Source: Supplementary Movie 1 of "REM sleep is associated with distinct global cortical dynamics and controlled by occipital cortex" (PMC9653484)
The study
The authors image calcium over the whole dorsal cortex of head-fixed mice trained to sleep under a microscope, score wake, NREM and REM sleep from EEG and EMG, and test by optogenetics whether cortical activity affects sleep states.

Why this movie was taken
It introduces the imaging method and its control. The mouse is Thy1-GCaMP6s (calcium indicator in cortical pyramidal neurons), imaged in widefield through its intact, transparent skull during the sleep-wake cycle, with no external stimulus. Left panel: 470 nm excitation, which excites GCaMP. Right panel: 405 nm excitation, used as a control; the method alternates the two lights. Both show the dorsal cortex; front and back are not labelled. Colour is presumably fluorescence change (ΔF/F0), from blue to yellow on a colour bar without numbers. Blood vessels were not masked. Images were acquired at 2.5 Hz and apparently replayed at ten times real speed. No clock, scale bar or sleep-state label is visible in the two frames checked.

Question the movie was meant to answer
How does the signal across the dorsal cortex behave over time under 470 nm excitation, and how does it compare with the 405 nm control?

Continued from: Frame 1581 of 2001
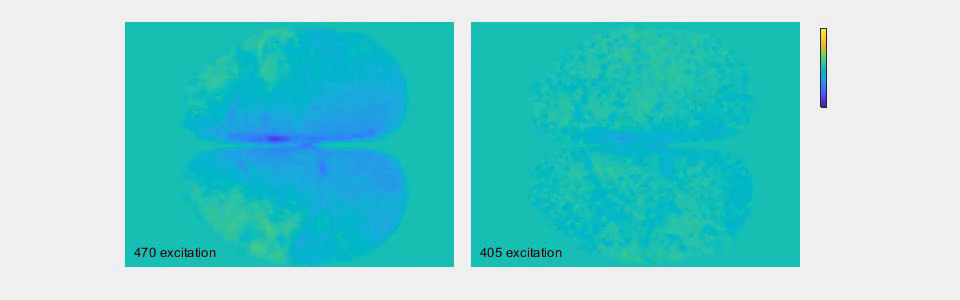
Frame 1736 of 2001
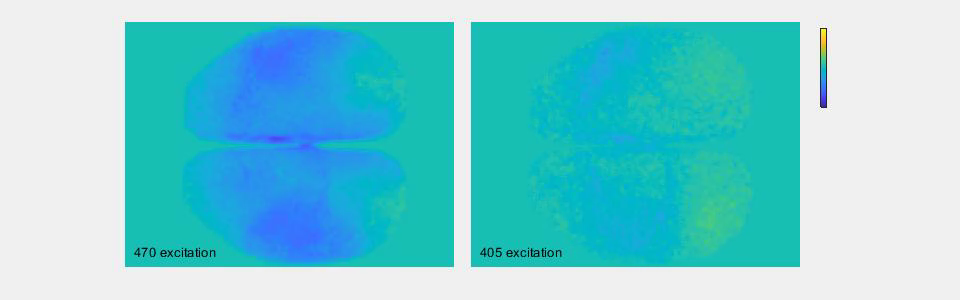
Pyramidal neurons return to short, mirrored bursts that change region every few seconds. Paired frontolateral patches flash at frame 1585 while posterior cortex is still low. At frame 1605 frontal, central and lateral cortex rises, and at 1645 central and lateral cortex leads a broad burst. Posterior cortex of one hemisphere is strongest at 1657, and 1.6 s later nearly everything is below baseline. A moderate burst follows at 1689, then central cortex at 1701 leads a burst that covers nearly all regions by 1705. Frontal cortex leaves first: it is well below baseline at 1709 while posterior cortex stays slightly raised, and by 1721 posterior cortex is low too. Weak frontal activity at 1733 precedes the frontal-central trough of frame 1736. Recurrent and callosal excitation probably builds each burst, and shared thalamic or neuromodulatory drive probably times them. The posterior dominance does not resume and the tempo matches labelled NREM recordings from this study; without a bright midline, sustained wakefulness looks less likely.

At 405 nm posterior cortex is slightly dim at frame 1657, so calcium drives its burst. Mirrored central dips at frames 1701-1709 accompany and outlast the central burst, consistent with vessel dilation. Another central dip near frame 1736 overlaps the 470 nm trough, so blood absorption may add to reduced firing there.

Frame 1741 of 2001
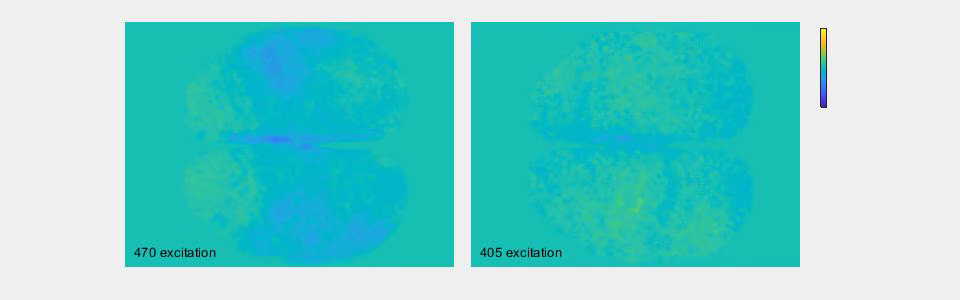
Pyramidal neurons probably start firing again across frontal and central cortex, lifting both hemispheres out of the trough within about 2 s. At 470 nm the frontal tips rise slightly above baseline and most other cortex comes close to it; the central patches, previously the deepest, stay lowest. Regions that left the broad event first thus lead the recovery, while the last posterior activity fades, dropping below baseline laterally in one hemisphere. Returning thalamic or neuromodulatory drive could restore background firing on both sides, but this is a return towards baseline, not yet a new event.

At 405 nm the central dips also vanish, with slight brightening in their place, and the posterior brightening turns to slight dimming. In central cortex both wavelengths therefore shift the same way, so calcium does not explain the whole change, although the larger frontal-central rise at 470 nm suggests it contributes most there. Loss within 2 s matches how briefly other 405 nm dips last in this part of the movie, so a transient blood change remains plausible. The midline stays low at both, consistent with sinus blood.

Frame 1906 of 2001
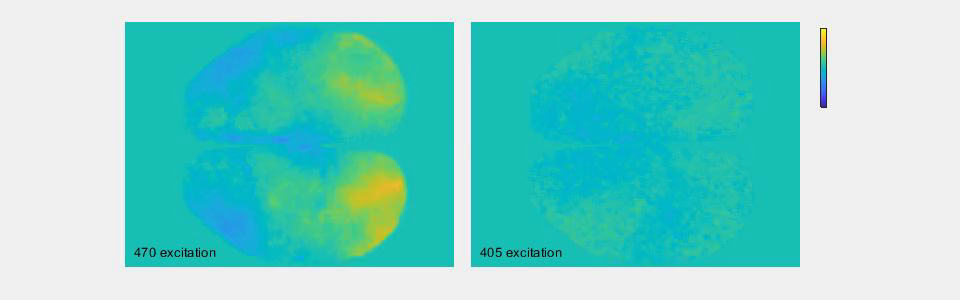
Pyramidal networks continue to alternate in brief bursts between frontal, central and posterior cortex, with deep quiet between. At frame 1769 frontolateral-to-central bands fire in both hemispheres; 1.6 s later central cortex is below baseline. Near-global quiet at frame 1797 leaves faint frontolateral crescents, and at frame 1809 posterior cortex bursts strongly, more in one hemisphere, with a weaker repeat at 1817. Quiet returns around frames 1821-1833. Moderate bursts follow at 1853 and, with posterior cortex strongest, at 1873; paired posteromedial foci are active at 1881, and nearly all cortex at 1889. By frame 1897 calcium is far below baseline, and by 1906 posterior cortex is active again, spreading into central cortex, more in one hemisphere, while frontolateral cortex is low. Callosal and thalamic input probably binds each mirrored network. The posterior bursts last under about 3 s, unlike the sustained posteromedial activity of the REM-like episode, so they fit NREM-like alternation better than a return to it.

At 405 nm posterior cortex brightens slightly during some posterior bursts, so a little of that rise may not be calcium, but the main bursts have only faint counterparts. Mirrored frontolateral dips around frames 1853-1861 accompany or follow frontolateral calcium, favouring blood absorption; the opposite brightening elsewhere may partly reflect the nearly fixed 405 nm average.

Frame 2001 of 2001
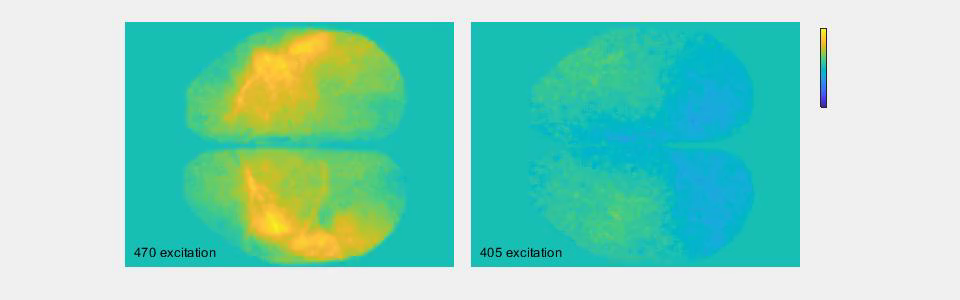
Pyramidal networks drop the posterior activity, shift forward in small steps, then fire two separate cortex-wide bursts. By frame 1909, about 1 s after frame 1906, both hemispheres are below baseline. A central strip in one hemisphere rises at 1921, frontal-central cortex at 1941 and paired central patches at 1953, each brief. Quiet at frame 1973 is followed by a broad burst at frames 1981-1985, strongest in central, lateral and posterolateral cortex and weaker posteromedially. It collapses within 2 s into a deep trough at 1989; frontolateral patches lead at 1993-1997, and by frame 2001 a new broad burst has risen along lateral-central bands. Callosal and shared thalamic or neuromodulatory drive probably recruits both hemispheres each time, and the fast collapse suggests that firing nearly stopped between them. The posterior activity at frame 1906 was brief, so a REM-like return is unlikely; short mirrored bursts continue to fit NREM sleep.

At 405 nm posterior cortex dims slightly at frames 1985-1989, recovers by 1997, and dims deeply on both sides at 2001 while 470 nm rises there. Calcium must therefore drive that rise; fast vessel dilation or dimming of calcium-bound GCaMP could make the dip, and the movie ends before their timing can be separated. Central cortex brightens slightly at 405 nm, so not all of its rise need be calcium. Throughout, 405 nm varies less than 470 nm.

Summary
Pyramidal neurons across both hemispheres pass through four phases of spontaneous activity. GCaMP6s reports their summed calcium, blurred by its decay over about a second. Times assume one movie frame per image at 2.5 Hz, so the movie spans about 800 s. In the first 125 s, broad events lasting roughly 5-9 s (frames 13-29, 101-125, 209-225 and 289-309) come with a bright midline and vessels. From about 130 to 490 s the cortex shows brief, mirrored bursts, mostly under 3 s, that move between frontal, central and posterior networks, with abrupt quiet between (for example frames 1057 and 1121). From about 494 to 621 s (frames 1237-1553) posteromedial cortex stays above central cortex at every look, bursting over a deepening frontal-central trough crossed by dark vessels. At frame 1557 the whole cortex reaches its lowest level; it recovers over about 8 s, and brief mirrored bursts return until the end. Left and right regions rise and fall together, probably through callosal and shared thalamic or neuromodulatory input. Labelled movies of the same study make wake, NREM, REM and then NREM-like sleep the likeliest sequence, but no EEG or EMG is shown here.

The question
Under 470 nm, signal rises and falls across whole hemispheres or paired regions over seconds, and its pattern changes between phases. At 405 nm it varies much less, usually in a different or opposite pattern, so calcium probably dominates the 470 nm changes. Central patches dim at 405 nm during the early broad events (frame 21), and posteromedial cortex dims during its strong activity (frame 1289). The control is not silent: frames 13-29 share midline and vessel brightening at both wavelengths. It is also limited. The 405 nm field average hardly changes, as if it had been subtracted, so a uniform blood change during global troughs such as frames 1121 or 1557 cannot be excluded. The movie answers clearly for regional contrast and only partly for global level; colour-bar values and sleep states are unlabelled.

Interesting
First, the posteromedial areas lead continuously for about 127 s, whereas outside this period their lead lasts no more than about 11 s. I am confident of the change in regime and fairly confident that it is REM sleep, from its likeness to labelled movies. Aligning it with EEG, EMG and eye movements would test the state; silencing retrosplenial cortex during it would test what it drives.

Second, during the brief bursts a region's 405 nm signal falls about 1.6 s after its calcium rises, then largely recovers in another 2-3 s; in the early broad events the dip lasts much longer. This probably reflects vessel dilation, with moderate confidence, because sampling is coarse and calcium-bound GCaMP may dim at 405 nm. Reflectance imaging of haemoglobin, plus mice expressing GFP instead of GCaMP, would separate them.

Third, in the REM-like phase the vessels turn dark at 470 nm with almost no 405 nm change, although both wavelengths brighten together over vessels in the early events. Greater blood oxygenation could do this, since light near 490 nm is more sensitive to oxygenated haemoglobin (PMC5003860); this is a guess. Imaging oxygenated and deoxygenated haemoglobin across REM sleep would test it.

